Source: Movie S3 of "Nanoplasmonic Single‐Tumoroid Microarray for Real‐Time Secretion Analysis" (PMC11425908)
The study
The authors build a label-free chip, a gold nanohole array topped with PDMS microwells, to follow VEGF-A secretion, size and movement of single colorectal tumoroids from a cell line or from patients, under normoxia, hypoxia, or hypoxia after drug pre-treatment.

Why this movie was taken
It is one of a set showing one tumoroid per condition. This one is an HCT116 (human colorectal carcinoma line) tumoroid in hypoxia (1% oxygen), pre-treated for one hour with 1 µg/mL actinomycin D (ActD), a transcription inhibitor, which was then replaced with medium. Bright-field, no fluorescent marker, 10× objective, cropped to one microwell unit: a central tumoroid well, with a detection well on each side joined to it by micropillar channels meant to block cells and debris. The pale vertical band over the left detection well is probably the spectrometer slit (not labelled). One image every 10 min at 37 °C; printed clock 0 to 20.71 h. Scale bar 100 µm.

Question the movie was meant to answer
How do the tumoroid's size, shape and position behave over about 20 h after this treatment?

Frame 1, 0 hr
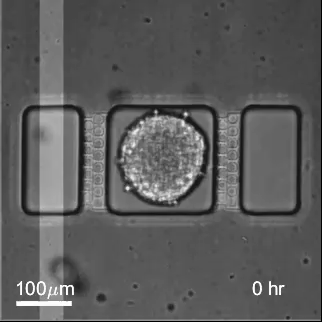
The central well holds one HCT116 tumoroid, a ball of colorectal carcinoma cells held together by cell-cell adhesion, cadherins among them, and by the tension of their actomyosin cortices. In 1% oxygen, tumour cells generally stabilise HIF-1α, which drives transcription of VEGF-A and glycolytic genes; secreted VEGF-A should diffuse through the micropillar channels to the side detection wells, while cells stay behind. Actinomycin D breaks this chain at its start: it binds GC-rich DNA and stalls RNA polymerases, so short-lived messages and proteins run down. In U-937 leukaemia cells MCL-1 mRNA halved in about two hours under the drug, and MCL-1 protein halved in about 30 min once its synthesis was blocked [PMC3142809]. Blocking transcription also lowers MDM2 and so stabilises p53 [PMC3996664]. How far transcription recovers after this one-hour pulse is not measured here. The movie therefore asks whether cells with impaired transcription can still grow, stay cohesive and move.

At the start the tumoroid is intact and compact. Its bright tissue is about 150-155 µm across, or 160-175 µm with the dark refracting rim, in a well about 190 µm wide. Its nearly round, sharp outline indicates that adhesion and surface tension still hold, and its thick, densely packed tissue scatters light into a grainy texture. A few small, bright round bodies sit at the margin, probably loosely attached or dying cells, or blebs. The surrounding medium and both detection wells contain no obvious shed cells, so no drug damage is evident yet, though bright-field cannot report viability inside.

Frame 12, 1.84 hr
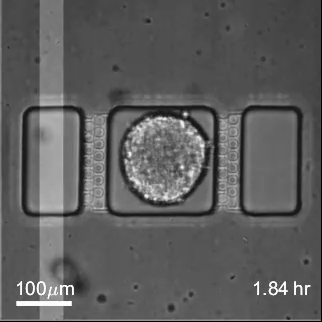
The tumoroid remains one cohesive ball while cells at its surface keep rearranging. Its diameter and place in the well barely change over 1.8 h, and the lower-left margin, where a small round body protruded, is now smoother. The bodies at the top and lower left disappear within roughly 40 min, another emerges on the right within 20 min and is faint by the end, and the one at the upper right persists throughout. Ordinary blebs retract within minutes, so that lasting body is more likely a loosely attached cell or a dying fragment. The others may have been reabsorbed, engulfed by neighbours or carried out of focus; no shed cells collect in the well.

This surface activity needs little new transcription: existing actin, myosin and cadherins can sustain it for hours. Stability therefore does not show that actinomycin D failed; losses of short-lived survival proteins may not yet have reached the tissue's shape.

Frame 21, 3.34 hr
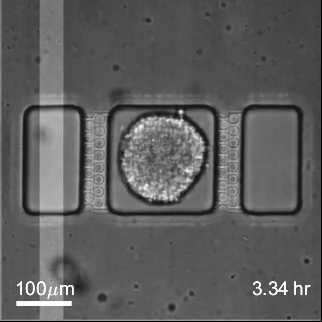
The tumoroid is slowly changing shape without growing, shrinking or breaking up: it stays about 160 µm across, but its lower-right side flattens progressively, leaving a blunt corner on the right. A gradual, one-sided change like this suggests that surface cells are exchanging neighbours or contracting locally, with actomyosin pulling through intact adhesions. A slight roll of a ball that was never perfectly round could give the same outline.

The persistent body at the upper right stays attached and drifts about 8 µm leftward over 1.5 h, which fits either crawling or flow of the surface layer, or a small rotation of the whole tumoroid. At the lower margin, beside the flattened side, a small knob becomes distinct by about 2.7 h and is less prominent at 3.34 h. The wells still contain no shed cells. If actinomycin D has depleted survival proteins by now, the loss has not yet produced visible disaggregation, and existing cytoskeleton is probably enough for this remodelling.

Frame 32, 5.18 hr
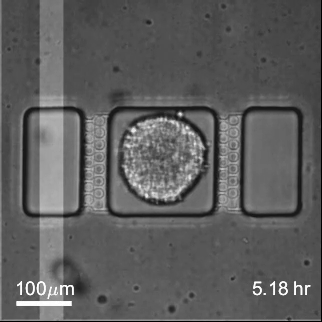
The tumoroid holds its size and cohesion, and its reshaping has slowed: it is still about 155-160 µm across, and the flattened lower-right side stops advancing and looks slightly rounder by 5.18 h. Surface tension acting through intact cell-cell adhesions would tend to round the ball in this way, although a small roll remains possible.

The body at the upper right has stopped drifting, moving only about 2 µm relative to the well, so the earlier displacement was not the start of steady rotation or surface flow. The thin link beneath it fades by about 4 h, leaving a compact round body in the gap beside the well wall. It is probably a cell or fragment losing its attachment, but bright-field cannot say whether it is dying.

Small protrusions persist along the right margin, probably blebs or loosely held cells. With no shedding into the wells, any actinomycin D toxicity is still not visible in the tissue's form, some five hours into the recording.

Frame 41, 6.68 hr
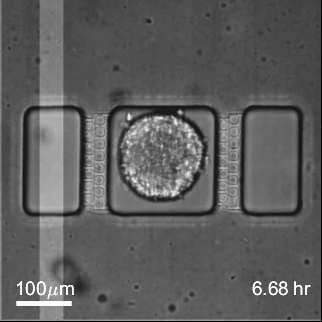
The tumoroid pushes a small body out of its surface while the rest of the ball stays cohesive and becomes rounder. At the upper left, a bright spot in the margin at 5.18 h bulges outward by 5.68 h and sits just outside the outline by 6.01 h. It then moves toward the upper wall, about 15 µm in all, staying beside the tumoroid, and looks elongated at 6.68 h, so it may still be tethered. Roughly 8-10 µm across while round, it fits a small or shrunken cell, or a large fragment. Its slow emergence and persistence argue against an ordinary bleb. In other epithelia, neighbours expel dying cells by actomyosin contraction. Loss of short-lived survival proteins after actinomycin D could cause such a death, but the companion movies of untreated HCT116 tumoroids, in normoxia and in hypoxia, also show single bodies of this size at the margin by this time. One body is therefore not a drug effect by itself.

The lower-right flattening has largely relaxed, which fits surface tension rounding the ball, though a roll could contribute. The tumoroid also edges about 3 µm toward the upper wall and now appears to touch it. Its diameter barely changes in this interval, but it is 1-3% smaller than at the start, whereas the untreated hypoxic tumoroid has widened by about a tenth over the same hours. The treated tumoroid is not growing, and no disaggregation is visible.

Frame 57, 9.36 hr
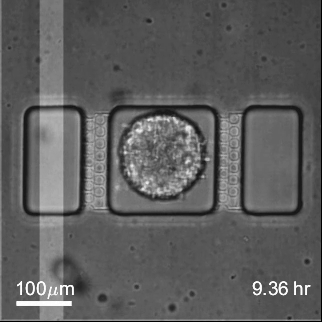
The tumoroid keeps shedding or resorbing single small bodies while its bulk holds together, close to the upper wall, and slowly contracts. Its bright tissue is now about 145 µm across on average, nearly 5% less than at the start. Cell shrinkage, tighter packing and cell loss could each account for this; none can be told apart here. The elongated body at the upper left looks irregular at 6.85 h and is gone from view by 7.01 h, so it may have broken up or left the focal plane. The long-lasting upper-right body holds its place until about 7.2 h, slides roughly 12 µm down along the margin by 7.35-7.52 h, then fades by about 8 h. Because the right-margin protrusions barely shift meanwhile, that body probably moved on its own rather than being carried by rotation. Detachment out of focus, breakdown or engulfment could each explain these losses.

A body bright at the lower-left rim at 8.68 h is replaced by 8.85 h by a faint one just off the surface. This drifts about 6 µm further by 9.36 h, probably a fragment that has come free. One right-margin body stands out persistently from about 8.5 h, too long for an ordinary bleb. The rim also looks coarser, with rounded, cell-sized patches, which could mean surface cells are rounding up and loosening, though a focus change could mimic this. Low-level cell death after actinomycin D is plausible, but bright-field has no viability marker to show it.

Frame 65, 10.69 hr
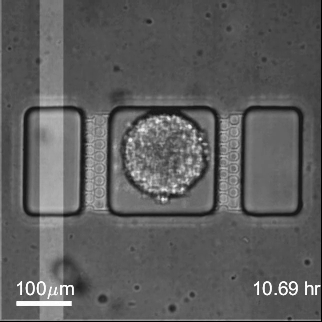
The tumoroid is now extruding material as a cluster rather than as single bodies, while most of its cells stay joined. At the lower pole, small bumps sharpen by 9.85 h, stand out as separate bright bodies by 10.19 h and gather by 10.52 h into a tethered clump, about 20 µm across at 10.69 h. Several shrunken cells, or one cell breaking into apoptotic bodies, would fit. Further faint bodies lie between the tumoroid and the left wall, so some fragments have probably come free.

The long-lived right-margin body loses prominence after about 10 h, as smaller bumps appear along that side. The tumoroid also nestles further against the upper wall, and its lower-right side flattens again, so the earlier rounding was temporary; local contraction, cell loss or a roll could explain this.

The tumoroid has narrowed by about 4-5% in diameter since the start, and its projected area has fallen by about 8%. At the same clock time the companion untreated tumoroid in hypoxia is wider than it began; it carries bright lumps and single bodies at its margin, but its outline stays smooth. Shedding alone is therefore not specific to the drug, whereas slow shrinkage fits impaired transcription better than hypoxia alone, with one tumoroid per condition. Delayed loss of survival proteins after actinomycin D is a plausible cause.

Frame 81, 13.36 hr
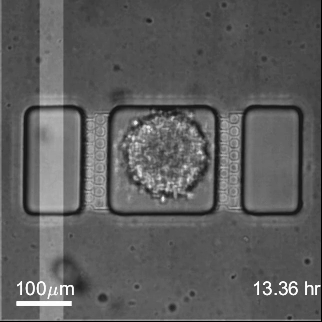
The tumoroid's surface layer is now loosening around most of its circumference, where earlier only single sites shed. Until about 12 h the change is mostly confined to the right margin and the lower clump. By 12.53 h small bodies project along the lower right, by 12.86 h along the top and left, and by 13.36 h the smooth rim is broken into rounded, cell-sized or smaller bumps, with a bright body newly prominent at the upper left. Surface cells are probably rounding, blebbing or fragmenting as adhesions fail, which fits delayed apoptosis after actinomycin D. Hypoxia alone is a weaker explanation: the companion untreated hypoxic tumoroid still has a mostly smooth, continuous rim at this time. Bright-field cannot confirm death.

The interior stays cohesive. The span including the loosened bodies is nearly unchanged from 10.69 h, but the compact bright core is only about 140 µm across, against about 150 µm at the start, so the loosened cells mask a smaller core. The lower clump narrows to one bright body that holds its place, arguing against rolling as the cause of the new outline. A bright body at the right margin from 12.53 h reaches the well wall by 13.19 h and is gone at 13.36 h, probably another loose fragment. More faint fragments lie to the left and lower left, and the medium around the tumoroid has turned grainier since about 12 h, while both detection wells remain clear.

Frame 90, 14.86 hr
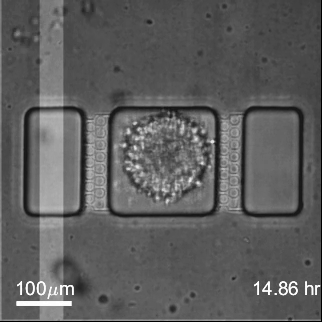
The tumoroid's outer layer keeps breaking into separate, rounded bodies while its core holds together. By 14.86 h bright, cell-sized or smaller bodies stud nearly the whole rim, yet the overall span and projected area stay within about 1-3% of those at 13.36 h. The rim is therefore loosening in place: its bodies neither disperse nor add tissue.

Many bodies change quickly: one at the upper right is prominent at 13.7 h but not at 13.86 h, whereas the upper-left group stays conspicuous until about 14.7 h. This mixture fits blebbing and fragmentation alongside slower cell rounding. In apoptotic cells generally, caspase-cleaved ROCK1 drives actomyosin contraction and blebbing [PMC8087448], so delayed death after actinomycin D remains the likeliest explanation, though unproven here.

The lower pole becomes bluntly pointed and, after a small cluster bulges there at 14.7 h, the lower-right edge looks straighter at 14.86 h, probably through local contraction or cell loss. A small bright body now sits beside the right wall. The detection wells stay clear.

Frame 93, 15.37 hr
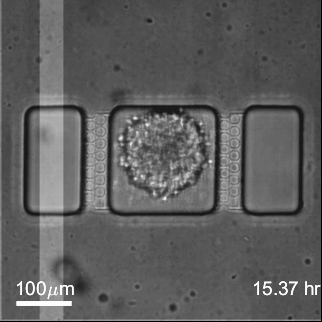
The tumoroid keeps fragmenting at its surface, and its still-joined core shifts and changes shape as a unit. Over half an hour it edges about 3-4 µm toward the left wall and about 3 µm toward the upper wall, at a nearly unchanged overall width. Contraction of the remaining actomyosin, uneven loosening of the rim or passive settling could each move it, so this need not be active migration.

Its upper side flattens by 15.2 h, as a broad dark patch opens again at the wall, where the dark rim had met the wall for hours before small bodies broke it up after 12 h. A steep surface deflecting light there fits this return better than new debris.

Bodies along the left rim stand out more, while the bright one beside the right wall disappears by 15.03 h; another appears lower on that side by 15.37 h, possibly the same fragment. The lower pole stays pointed, tipped by a persistent body, and a curved crease appears there, probably where a group of cells is bulging or separating. Delayed apoptosis remains plausible, but core adhesion has evidently not failed.

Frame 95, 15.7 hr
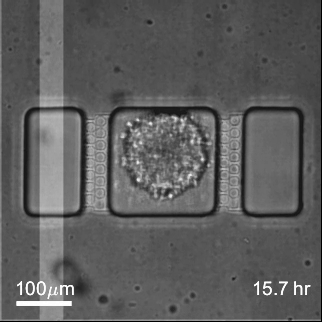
The tumoroid's lower pole loosens further, while the rest of the ball still behaves as one joined mass. The curved crease there is gone by 15.54 h. By 15.7 h the tip is a knot of small round bodies with dark gaps between them, still attached to the core. The crease was therefore probably an early sign of this group loosening. Several cells rounding up, or a few breaking into apoptotic bodies, would both fit delayed death after actinomycin D, as would a change of focus at this edge.

The tumoroid moves back about 3-5 µm toward the right wall at an unchanged width of about 160 µm, partly reversing its earlier leftward shift. Such back-and-forth motion favours uneven contraction or passive jostling over directed migration. The dark patch at the upper wall widens slightly, and the small body at its right end disappears by 15.7 h. The bright upper-left bodies persist, too long for ordinary blebs, and both detection wells remain clear.

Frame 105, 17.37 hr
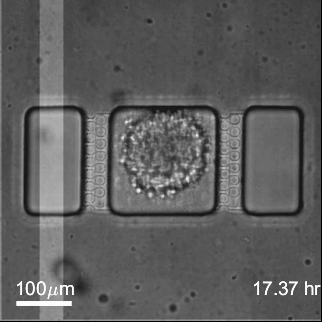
The tumoroid's lower surface is coming apart into separate round bodies, while the core stays joined. The knot at the lower pole opens out: distinct bodies line the pole by about 16.2 h, and by 17.04-17.37 h a row of them, each roughly 8-10 µm across, stands along the lower-left margin with dark gaps behind. The pointed tip becomes blunter as they spread. Their persistence over several images argues against ordinary blebs and fits shrunken, rounded cells or large apoptotic fragments held by remaining contacts. Delayed apoptosis after actinomycin D remains likely, though still unproven.

Overall width stays near 160 µm, but this includes loosened bodies, so it says little about living tissue. Small bumps also project into the dark patch at the upper wall, whose extent fluctuates; this favours a steep, irregular tissue edge over fixed debris. A round body appears beside the right wall at 16.87 h and is gone by 17.04 h, perhaps drifting out of focus. Both detection wells remain clear.

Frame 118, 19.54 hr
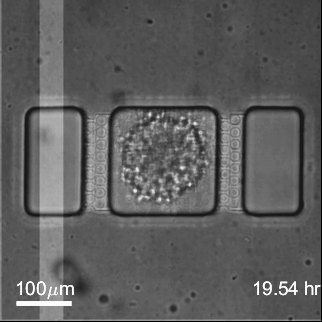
The tumoroid's loosening now reaches beyond its rim. By 19.2-19.54 h the lower third is a coarse mosaic of bright, rounded bodies separated by dark gaps, and a dark cleft sets a band of upper-right rim material apart from the core. Cells in these outer layers are probably rounding and fragmenting as contacts fail, which fits advancing apoptosis after actinomycin D, though a focal shift could sharpen the texture. The bodies still hold together as one mass about 160 µm wide, so residual adhesion or entangled debris keeps it from dispersing.

The lower-left row merges into a knobbly margin, and the lower pole advances several micrometres toward the lower wall. Meanwhile the dark patch at the upper wall fades, and is gone by about 19.2 h as separate bodies become visible there. This supports a steep tissue edge rather than fixed debris, now relaxed by sagging or loosening. Faint material lies below the pole, but both detection wells remain clear.

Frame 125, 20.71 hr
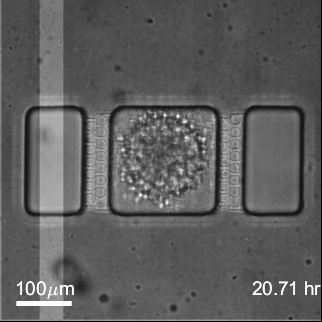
The tumoroid ends the recording as a loose aggregate of rounded bodies rather than a smooth tissue. The upper-right cleft loses its outline after about 20 h as the band beside it breaks into separate bodies, and similar bodies now cover the upper third as well as the lower. Only the centre keeps a finer texture; it has looked darker than the rim since the start, probably because tissue is thickest there, so its darkness does not show that it is healthier. At the lower pole, bright bodies come into view where there was only faint material, and by 20.54-20.71 h they project roughly 10 µm further toward the lower wall. The whole aggregate has also sagged 5-6 µm back from the upper wall since about 17.4 h. Settling of loosened cells, or their entry into focus, could explain this. Another body stands out persistently from the upper-left rim.

The overall span is close to that at the start, so overall size and position hardly record the loss of integrity; surface texture does. A late onset, after some 12 h, fits delayed apoptosis. The companion untreated HCT116 tumoroid, in the same hypoxia for 20.4 h, stays a wider, joined tissue, so hypoxia alone does not readily explain the breakdown. That is one tumoroid per condition, without a viability marker. Both detection wells remain clear, consistent with the pillars retaining cells.

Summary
An HCT116 tumoroid keeps its shape because cell-cell adhesion and actomyosin tension hold its cells together. Actinomycin D blocks RNA synthesis, so short-lived survival proteins should run down while existing adhesions and cytoskeleton persist for hours. Hypoxia generally drives VEGF-A transcription, which the drug should also blunt, but bright-field shows neither.

Until about 5 h the tumoroid stayed compact, flattening on one side with only minor surface activity. By 6 h it extruded one small body, and by 10.7 h a tethered clump stood at its lower pole; meanwhile it shrank slowly, losing about 8% of its projected area. Between about 12 and 13.4 h the smooth rim broke into cell-sized or smaller bumps around most of its circumference. Loosening deepened at the lower pole from 15.7 h and reached beyond the rim by 19.5 h. At 20.71 h it was a loose aggregate of rounded bodies. Delayed apoptosis is the likeliest explanation, but it was not shown directly.

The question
This movie answers clearly for this tumoroid's projected form, and with its companion movies partly for the treatment's effect. The tumoroid does not grow: its diameter falls about 4-5% by 10.7 h and then changes little, while the late span includes loosened bodies around a core about 140 µm across at 13.36 h, against about 150 µm at the start. Shape changes most: a smooth ball at 0 and 5.18 h becomes bumpy by 13.36 h, irregular with a pointed lower pole at 15.7 h, and ragged by 20.71 h. Position changes little: it drifts about 9 µm toward the upper wall by 15.7-17.4 h and 5-6 µm back by the end, with sideways shifts of a few micrometres, in a well that leaves little room.

The untreated HCT116 tumoroid in hypoxia widens by about a tenth within 9 h and stays a joined tissue to 20.4 h; the normoxic one widens slightly and also stays whole. Single marginal bodies occur in both, so only the shrinkage and the breakdown of the rim point to the drug. The comparison rests on one tumoroid per condition.

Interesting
First, surface failure spread from a few sites to most of the rim within about 1.5 h, after some 12 h. Loss of MCL-1 alone is a poor clock for this: in other cells its message halves in about two hours under actinomycin D and its protein in about 30 min without synthesis [PMC3142809], and HCT116 cells survive if either Bcl-xL or MCL-1 remains [PMC9922828]. A slower step, such as rising p53 [PMC3996664] or decay of Bcl-xL, may set the delay. The timing is clear; the mechanism is a guess. Caspase-3/7 imaging, MCL-1, Bcl-xL and p53 time courses, and a caspase inhibitor would test it.

Second, two patient-derived tumoroids given the same drug and hypoxia (companion movies S6 and S9) keep a joined outline to 20.7 h, although S6 sheds fragments. Wholesale loosening may therefore be particular to HCT116, through its adhesion, proliferation or p53 status. Confidence is low with one tumoroid each; replicates and viability staining would help.

Third, the medium around the treated tumoroid becomes grainier from about 12 h, as the rim breaks up, but not around the untreated HCT116 tumoroids, and the continuous dark outline largely disappears by 20.71 h. Fine debris is the likeliest source. If cells also leak, stored VEGF-A could be released and complicate the secretion readout; I am unsure. Propidium iodide or LDH release alongside VEGF-A measurement would test it.

